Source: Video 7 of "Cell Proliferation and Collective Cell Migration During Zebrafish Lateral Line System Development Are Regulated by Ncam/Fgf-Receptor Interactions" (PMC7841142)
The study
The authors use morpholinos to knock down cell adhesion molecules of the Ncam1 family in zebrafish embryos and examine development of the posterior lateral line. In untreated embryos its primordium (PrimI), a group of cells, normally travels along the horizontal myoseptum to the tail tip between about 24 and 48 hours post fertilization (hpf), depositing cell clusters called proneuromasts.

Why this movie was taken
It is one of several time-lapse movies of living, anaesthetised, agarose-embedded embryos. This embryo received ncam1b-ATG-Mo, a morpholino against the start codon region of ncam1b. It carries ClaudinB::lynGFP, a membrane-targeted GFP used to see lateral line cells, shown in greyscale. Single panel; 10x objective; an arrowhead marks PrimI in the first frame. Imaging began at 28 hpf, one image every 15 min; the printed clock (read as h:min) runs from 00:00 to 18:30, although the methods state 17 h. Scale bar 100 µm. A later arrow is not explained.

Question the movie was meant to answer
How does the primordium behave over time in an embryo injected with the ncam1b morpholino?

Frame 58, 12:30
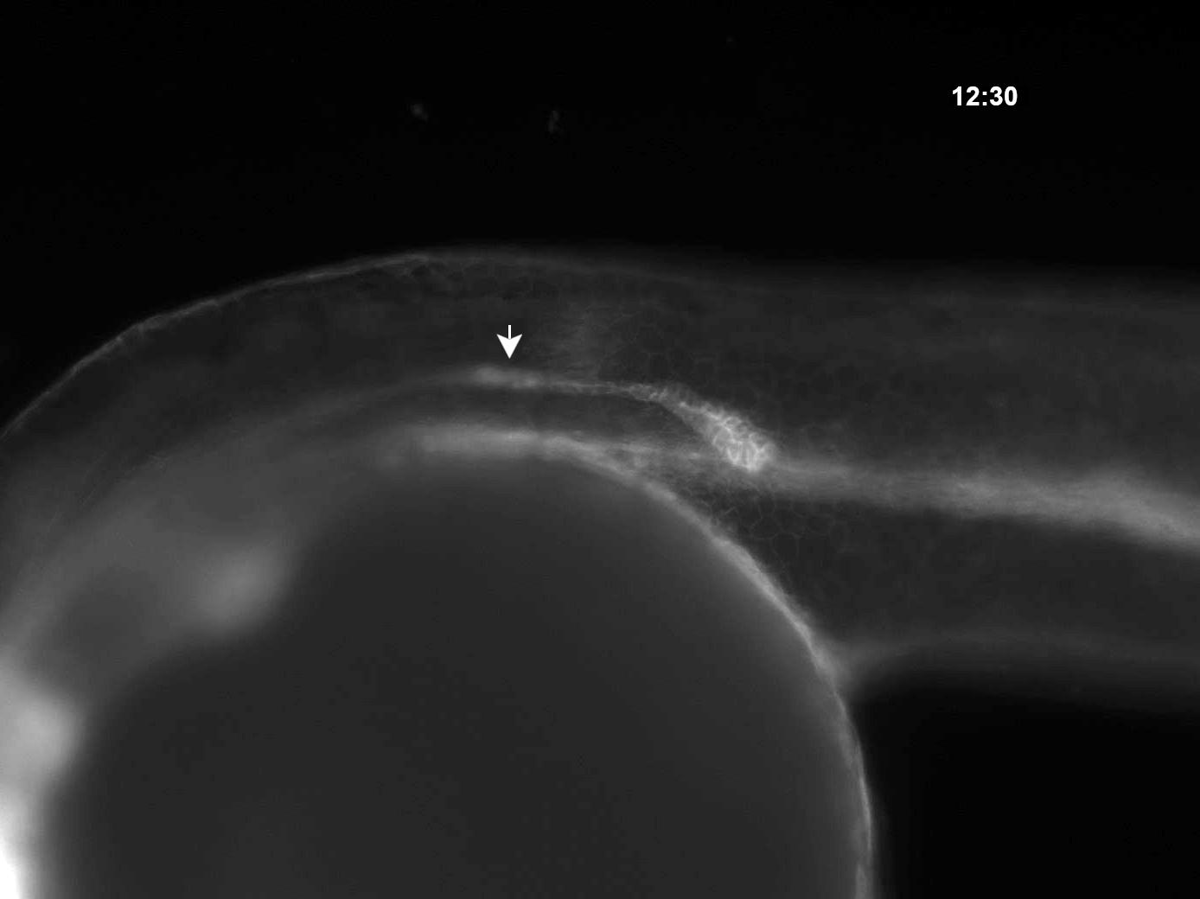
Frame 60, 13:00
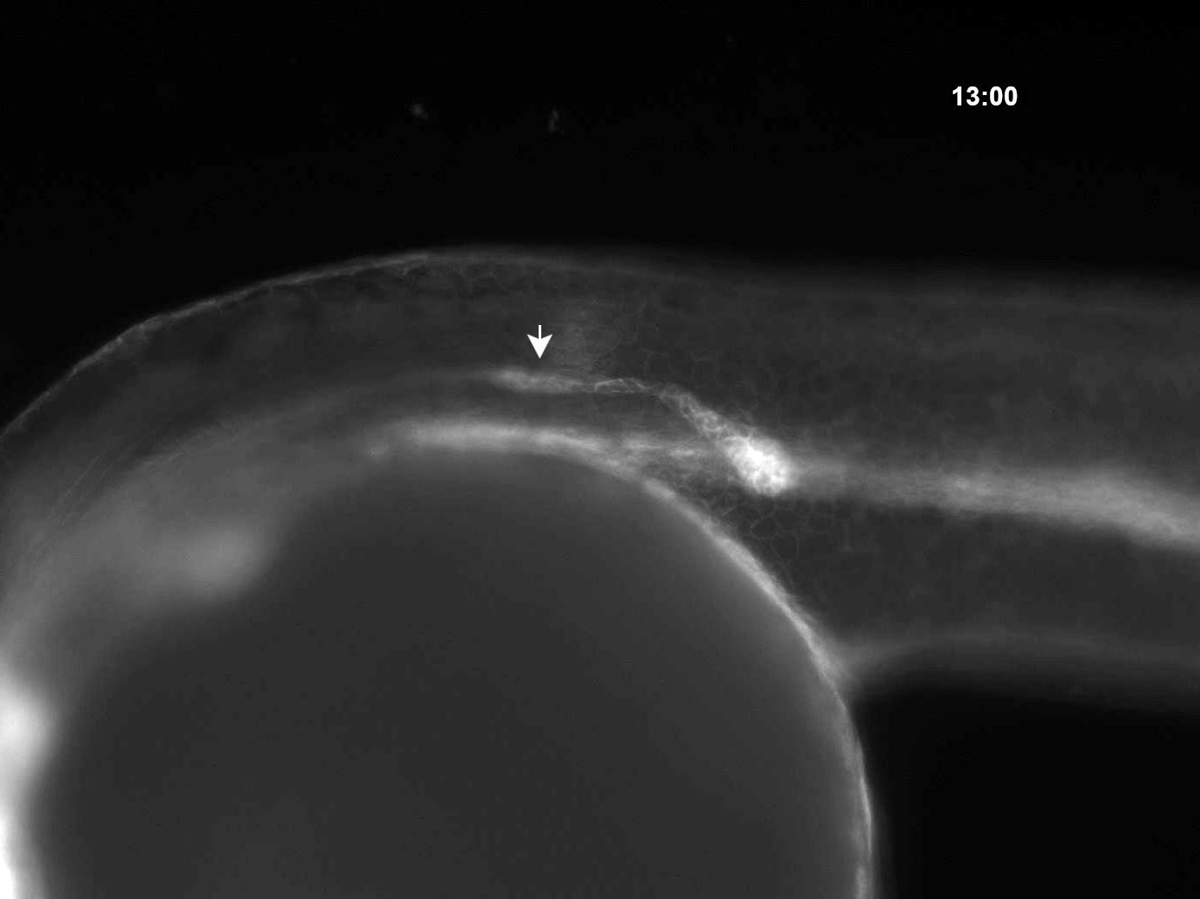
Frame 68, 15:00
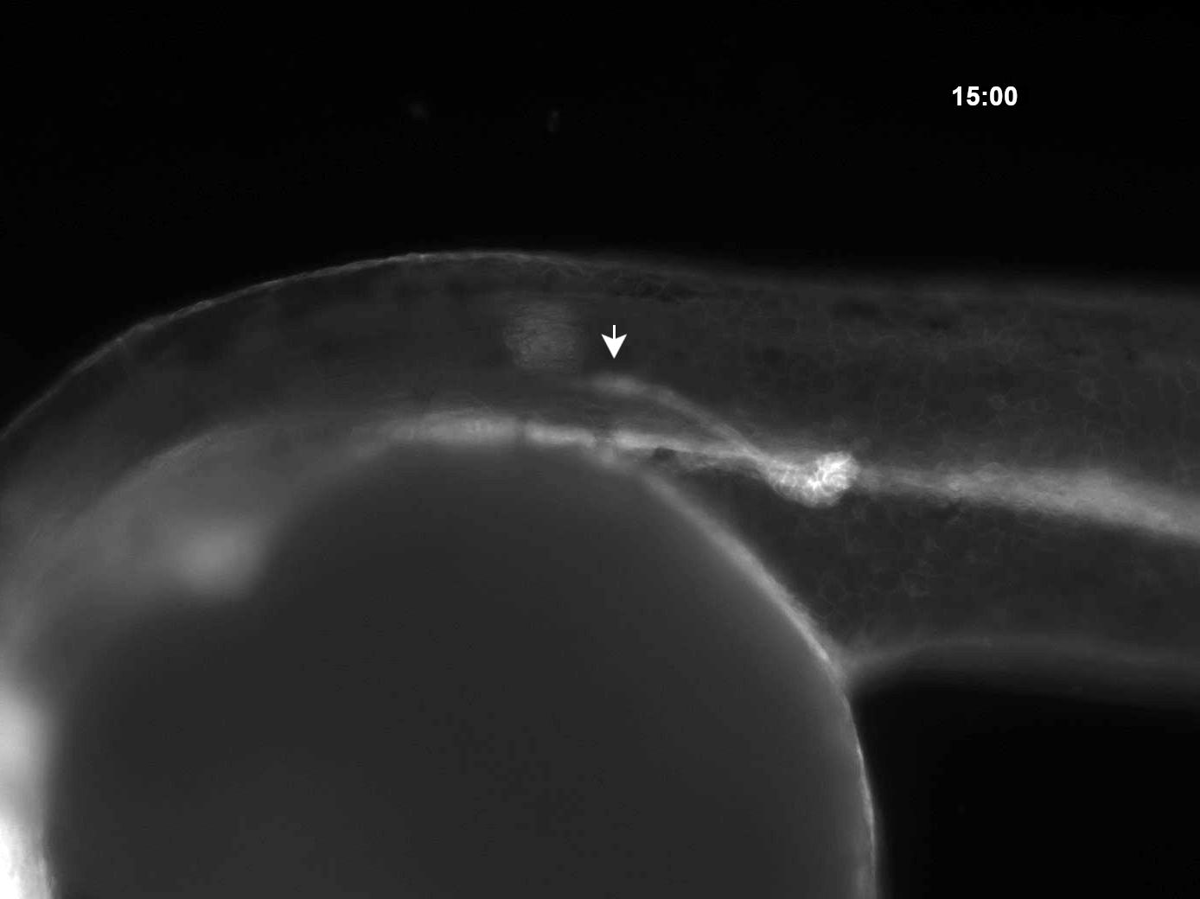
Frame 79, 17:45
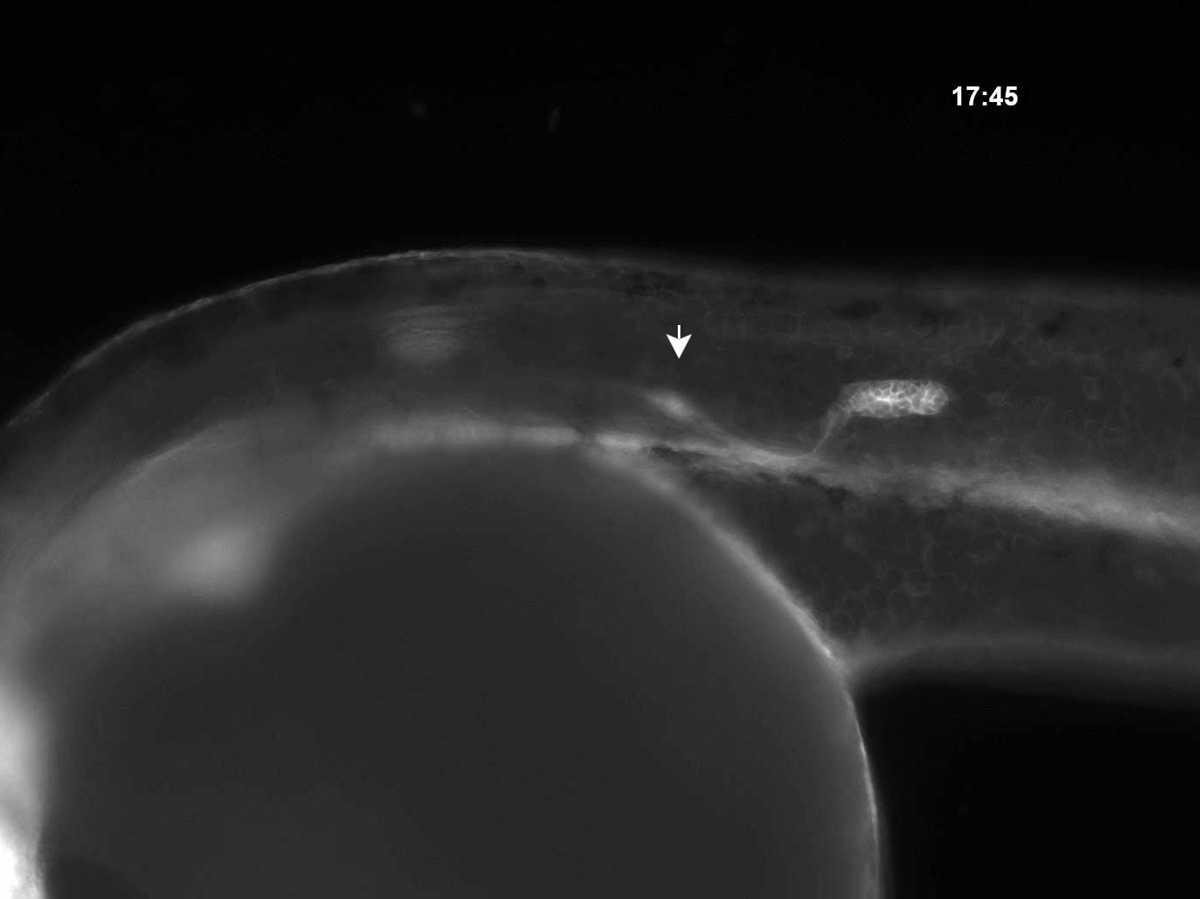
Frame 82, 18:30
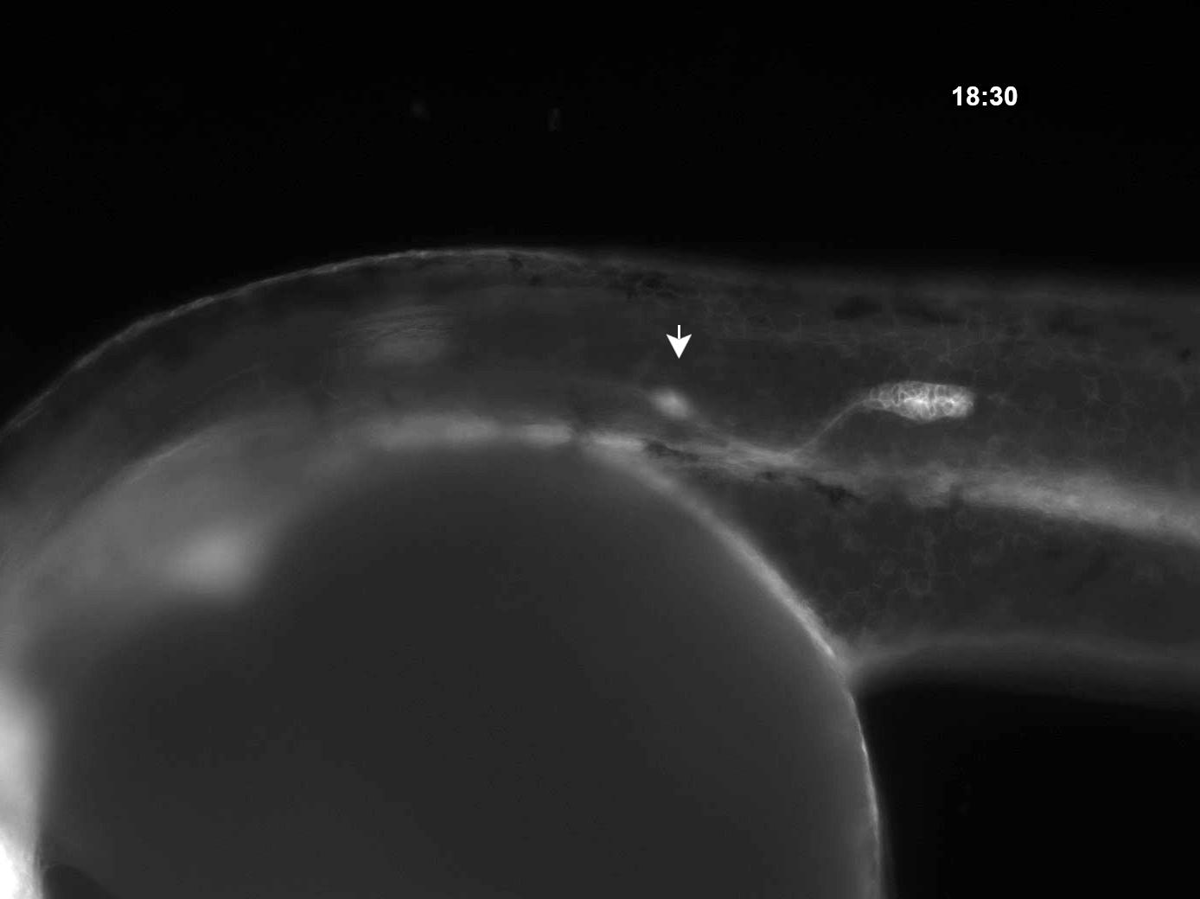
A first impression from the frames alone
The primordium leaves the pronephric duct by climbing almost perpendicular to the trunk axis and returns to its earlier dorsoventral level. Seen: the body lies on the duct at 15:00 and stands nearly dorsoventral at 15:30-16:00, with little tailward progress. The front then turns sharply tailward near the level the primordium held at about 11:00. Known from other work: primordia with poor myoseptal Cxcl12a can be diverted onto the pronephros, so the ventral drift has precedents, but a spontaneous escape is harder to explain. A collective that follows a self-made gradient along a stripe has no obvious way to sense a stripe some 60 µm away. Inference: a vertical route such as a somite boundary may have led it back, diffusing Cxcl12a may reach the duct at that one level, or leading cells may have become responsive again as the morpholino was diluted.

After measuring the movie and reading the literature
Straying cell group climbs back to its path
In one zebrafish embryo treated with the ncam1b morpholino, the migrating lateral line primordium drifted down onto the kidney duct, stayed about two hours, then climbed almost straight up and resumed moving tailward; the source paper already reports this departure and return for this very movie.

What could not be tested comes first: no ligand, receptor, somite boundary or depth can be read from this movie, so the cause of the climb is open. The event was seen once, in one embryo.

The lateral line primordium normally glides along the flank to the tail. In this ncam1b morphant it tips ventrally from about 11:30 and by 13:00 lies on the bright pronephric duct. It stays about two hours and nearly stops, advancing about 9 um in the hour before 14:45. Its front then bends upward: in the hour from 15:00 the dorsalmost point rises 54-56 um while moving about 5 um tailward, in two separate segmentations. The body follows through a right angle, the front turns sharply tailward, and level travel resumes. The duct and ventral trunk do not rotate. The observation is real.

One part needs narrowing. The return to the 'earlier level' holds in image height, but relative to the extrapolated duct line the primordium ends some 20-25 um higher than before departure, and closer to the duct than in two comparison embryos (63 against 82-95 um). Curvature and tilt may explain both, so regaining the same track is not proven.

Of five other movies, none repeats the rest on the duct and steep climb. One, Video 5, shows a smaller departure and return labelled by the authors. Neither the control-morpholino nor the ncam1a primordium strays, and one ncam1b morphant, Video 4, only slows.

The source paper states the event outright for this movie and attributes straying to reduced cxcr7b. Figure 6D fits: cxcl12a is scored in all ncam1b morphants while cxcr7b remains in only about 28%. So a strip to return to is expected, which counts against a missing-ligand explanation; but whether this embryo had lost cxcr7b is unknown. Loss of eya1, also with low ackr3b, produces stalling and U-turns. The simplest account, inferred, is weak steering followed by re-encounter with the strip. An exploring front that meets it by chance needs no sensing at 60 um.

Of the first reader's three mechanisms, morpholino dilution is unlikely, because Ncam1b protein is still drastically reduced at 48 hpf. A somite-boundary route and local Cxcl12a at the duct remain untested: filtering shows only skin cells.

What is left as new is descriptive: the steepness and timing of one climb. Several morphants with boundary and cxcl12a markers in 3D would be needed to make more of it.

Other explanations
1. Vertical tissue route such as a somite boundary (about 15%). For: narrow, straight, near-perpendicular climb. Against: high-pass averages show only skin cells, so untested, not excluded.

2. Local Cxcl12a reaching the duct at that level (about 12%). Nothing measured for or against; Figure 6D scores presence of cxcl12a, not where it is.

3. Weak or missing myoseptal ligand caused the diversion, as the first reader's precedent implies (about 5%). Against: cxcl12a is scored as expressed in all ncam1b morphants.

4. Morpholino dilution restored responsiveness (about 3%). For: the return is late. Against: Ncam1b protein is still drastically reduced at 48 hpf by western blot (Figure S1D); Video 5 returns by about 9:30 on the clock.

5. Bent myoseptum or projection effect (about 8%). For: single widefield view, focus change at 67-68, level relative to the duct differs before and after. Against: the body bends by 90 degrees and leaves a duct that stays fixed.

6. Elastic pull by the trailing string (about 2%). For: the arrow marking the proneuromast moves about 250 um tailward, frames 44-82. Against: the front rises first.

7. Rotation or drift (below 1%): excluded.

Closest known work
Nearest: PMC7841142, the source (opened in passages): same event, same movie. Left over: only the geometry and timing of the climb.
PMC11459259 (opened in passages): eya1 loss, low ackr3b with normal cxcr4b and cxcl12a, stalling and U-turns; no duct diversion or return found in the passages read.
PMC1847803 (opened in passages): describes U-turns at breaks in the SDF1 trail and stalling of cxcr7 morphant primordia; no dorsoventral return found.
PMC3245281 (opened in passages): lbx2 morphants, weak discontinuous sdf1a and impaired migration; no return found.
PMC4249873 (opened in passages): PrP2 morphant primordium stops, rounds up, moves again; no detour-and-return found.
PMC8631670 (opened in passages): no stray-and-return found.
Recalled only, not opened: Haas and Gilmour 2006 (cited by the source), and reports of primordia following the pronephros when myoseptal ligand is lost.

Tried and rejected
Segmentations in checks failed or were captured by the duct and yolk edge; a check works from frame 59 and a check covers frames 51-55 and the dorsal tip during the climb. Dorsal-edge registration was captured by the moving arrow. High-pass search for somite boundaries found none. Rotation and drift rejected. Morpholino dilution and missing ligand made unlikely by checks. Searches for duct diversion with later return found no match beyond the source.

